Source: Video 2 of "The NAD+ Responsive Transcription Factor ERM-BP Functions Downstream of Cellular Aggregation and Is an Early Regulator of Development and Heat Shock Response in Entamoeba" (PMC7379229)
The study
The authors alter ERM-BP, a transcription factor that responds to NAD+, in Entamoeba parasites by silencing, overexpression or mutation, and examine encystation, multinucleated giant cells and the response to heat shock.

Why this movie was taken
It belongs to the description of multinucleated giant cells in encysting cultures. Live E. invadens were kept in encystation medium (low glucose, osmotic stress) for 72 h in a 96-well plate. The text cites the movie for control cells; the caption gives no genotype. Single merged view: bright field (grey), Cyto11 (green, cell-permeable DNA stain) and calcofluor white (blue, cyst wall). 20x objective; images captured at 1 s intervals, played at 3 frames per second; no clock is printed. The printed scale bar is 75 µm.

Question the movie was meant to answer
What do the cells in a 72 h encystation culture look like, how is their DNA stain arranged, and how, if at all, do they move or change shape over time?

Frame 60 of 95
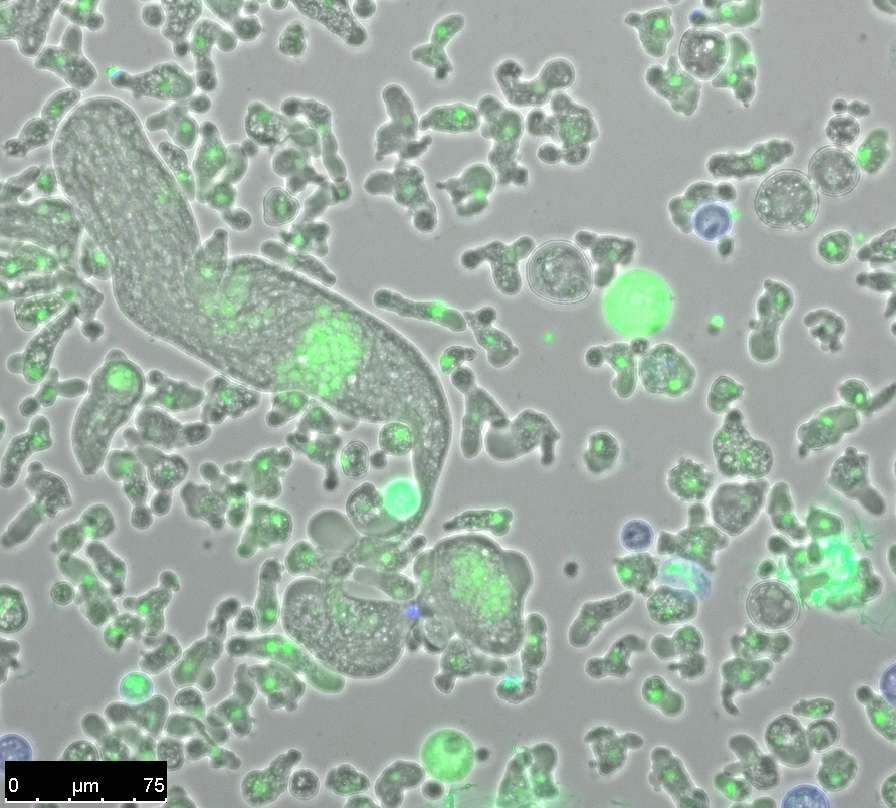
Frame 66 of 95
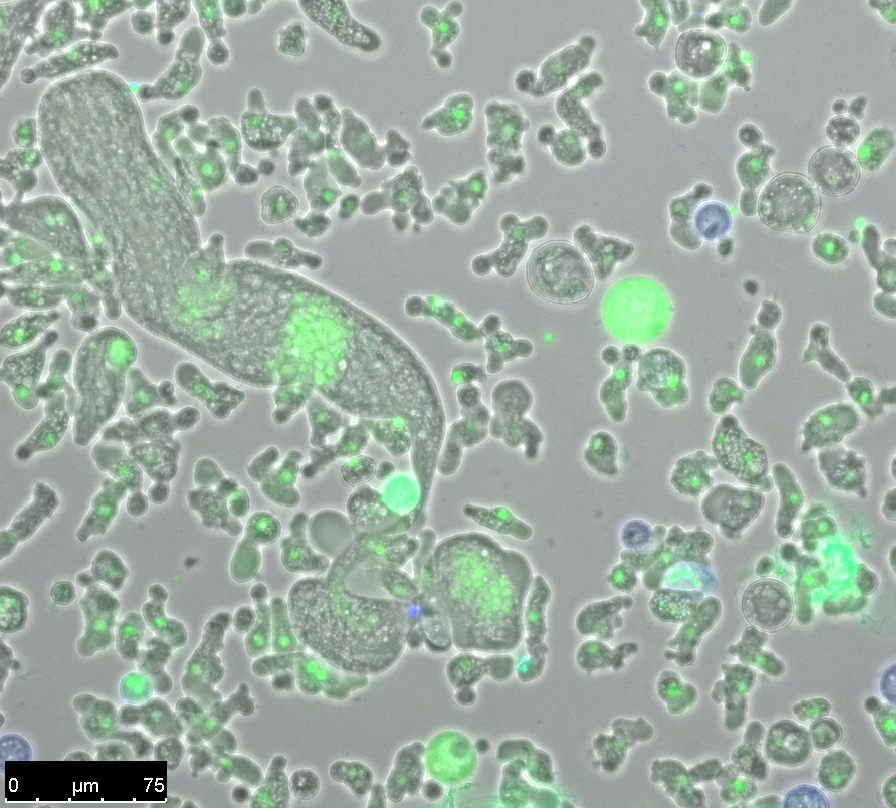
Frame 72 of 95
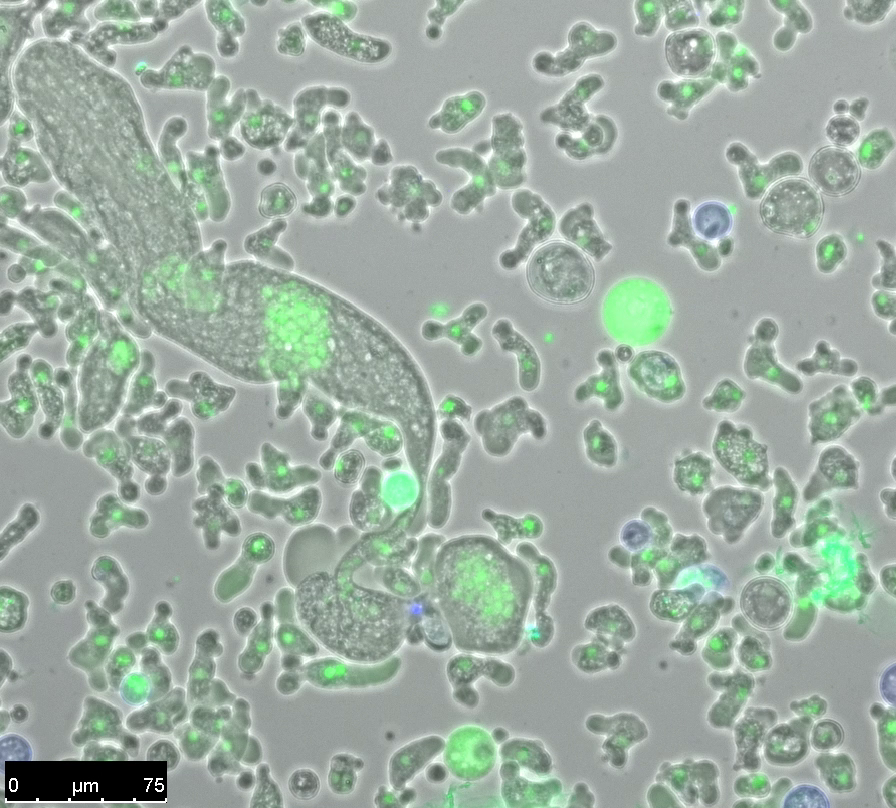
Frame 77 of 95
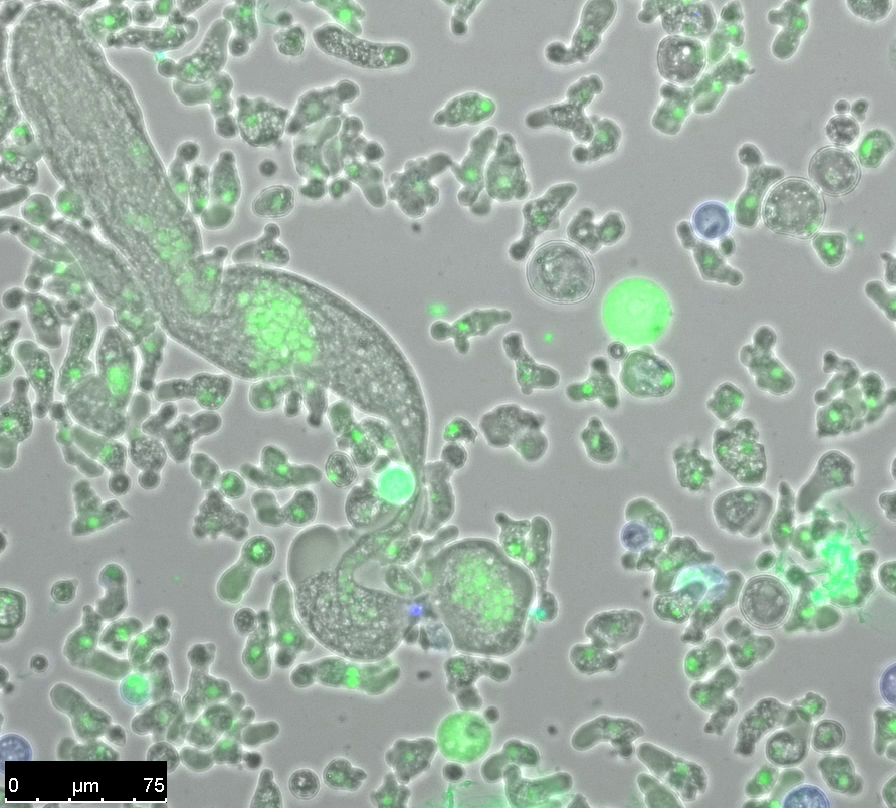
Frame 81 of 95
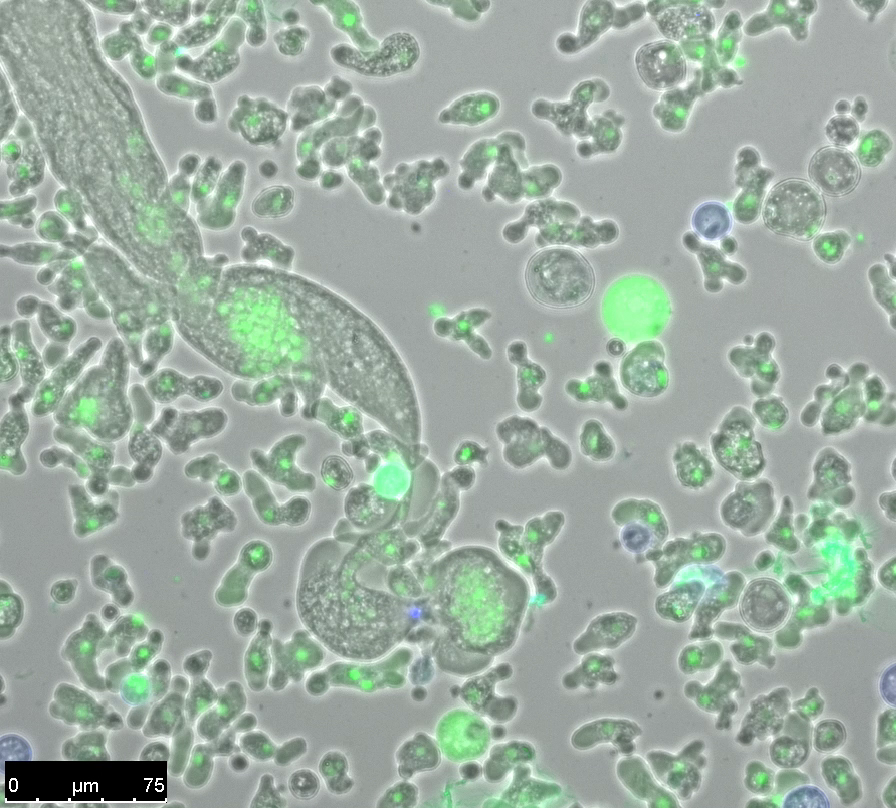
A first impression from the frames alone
Giant appears to tear off its rear while a small amoeba crosses the thinning neck. Seen: the limb narrows to a strap, a small amoeba comes to lie across it at about 80-86, and the limb then ends bluntly while the strap on the other side ends in a stump. Both parts keep Cyto11 spots, very unequally shared. Established: helper cells ('midwives') that cut the bridge of dividing E. invadens have been described, and tearing fission of giants is reported in PMC6079502. Inference: this may be midwife-assisted fission of a giant in encystation medium. The neck was already about 2 µm wide before the crossing, so the amoeba may be only a bystander. A hidden thread is possible.

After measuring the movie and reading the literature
Small amoeba crosses a giant's neck before breakage
In one giant multinucleate amoeba, the body pulls away from its rear until only a strand of about 2 µm joins them; a small amoeba then moves across the strand, and about ten seconds later the last visible strand is lost, which looks like the neighbour-assisted splitting already published for these giants, though whether the neighbour cut it is untested.

This rests on one event in one giant. Whether the break is complete, and whether the neighbour caused it, could not be tested.

The giant crawls up and left while its rear stays. The limb between them, pressed past a dual-stained sphere, thins from about 4.3 µm at frames 48-60 to 2.3 at 68 and 1.2-1.9 at 76-79 (about ±1 µm). So the neck was thin before any crossing, as the first reader warned.

A small amoeba does cross. It is not the one on the right of the neck, which overlaps the edge at 67-69 without breaking it and then lies alongside. The crosser comes from the pocket on the left: its tip wedges over the limb at 80, a bleb emerges on the far side at 81-83, and its nucleus is on the right by 85.

The reader's break time looks too early. By eye a dark strand still runs from the rear, between sphere and clear bleb, up past the amoeba at 88-90, and is gone at 91; a round-tipped finger is left on the rear side at 92-94. Above the sphere the line falls from 23.5 grey levels at 90 to 1.7 at 91, against up to 8.8 at control places. Beside the sphere it is mostly no stronger than control, and an earlier measure was as low at 84-85 as after the loss. Separation at 90-92 is therefore likely, not proven. The limb shows no recoil, and the amoeba covers the gap to the end. A clear bleb grows beside the strand during this time, from a flange present since about 66.

The best reading is cytofission of the giant with a neighbour across the bridge as it fails. Helper and bystander fit about equally. The other movie, with 32 of 100 frames viewed, shows a giant that never forms a neck.

The source paper does not report the event. Figure 2B appears to show this giant before necking, and cytofission is mentioned only as something giants may do. The biology is published: Krishnan and Ghosh 2018 describe E. invadens giants tearing apart, with uneven nuclei, and trophozoites converging to sever the bridge. In E. histolytica 14 of 40 divisions had a helper and 18 of 40 broke unaided. I would not call this example unconfined: the limb moves at about 0.5-1 µm/s, close to their compressed giants. What remains new is minor: the bleb and the lag.

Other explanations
1. Traction alone; the amoeba is a bystander (about 45%, given a break). For: thinning before contact; many small cells touch the neck, one overlapping its edge at 67-69 without breaking it; 18 of 40 E. histolytica divisions sever unaided. Against: coincidence in place and time.
2. Not fully separated by 94 (about 35%). For: no recoil, sphere still shifting left with the limb after 90, gap covered, and unsevered bridges can rejoin. Against: loss of the line from 23.5 to 1.7 grey levels in one frame above the sphere, and a round-tipped stump.
3. The line at 80-90 is the bleb's or crossing cell's edge, and the neck parted earlier, at about 80-83 (about 20%). For: weak contrast beside the sphere, not above control. Against: the line carries granules and a Cyto11 spot in its lower part and continues past the bleb's top at 88-90.
4. Two cells in contact, nothing torn (about 10%). Against: limb and rear share an unbroken granular body early on.
5. Splice or compression (<3%).
Rivals overlap and do not sum to 100%.

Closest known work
PMC6079502 (passages opened; its figures and movies not viewed) is nearest: E. invadens giants from encystation cultures tear in two by moving in opposite directions, nuclei shared unevenly (Fig 4C); 'MGC cytofission was assisted by trophozoites', which converge and sever the bridge (Fig 5B, Movies S8-S9); unsevered bridges rejoin (Fig 5A). Same species, cell type and act. Differs: they state slide-coverslip confinement; here a 96-well plate. The limb here moves 1-2 px per frame, about 0.5-1 µm/s, like their confined giants (0.66) rather than free ones (0.15), so lack of confinement here is not shown. Left as new: only the clear bleb beside the strand and the roughly 10 s lag.
PMC2659751 (passages opened): E. histolytica helper cells migrate through the bridge; 14 of 40 divisions assisted, 18 of 40 unaided, 8 of 40 aborted. Same act, ordinary cells, other species.
PMC6562445 (not opened): midwife division in Dictyostelium without chemotaxis.
PMC7374626 (not opened): giant Acanthamoeba divide through stretched bridges.
Biron et al. 2001 (cited in checks, not opened): midwives in dividing E. invadens.

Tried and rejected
Blue-spot tracking as a rear reference failed after frame 46. Sphere tracking by blue was biased by fading; redone in green, it too shrinks after 86. Patch motion for recoil: no step at 90-91, unreliable at 72-79 and for the rear lobe. One-band strand depth was ambiguous at 82-85; six bands with control places decided the upper band at 90-91 but left the rows beside the sphere undecided. Rejected: that the amoeba on the right is the cutter (it stays alongside), and that the clear body at 80-94 is a crossing amoeba (no granules or nucleus).

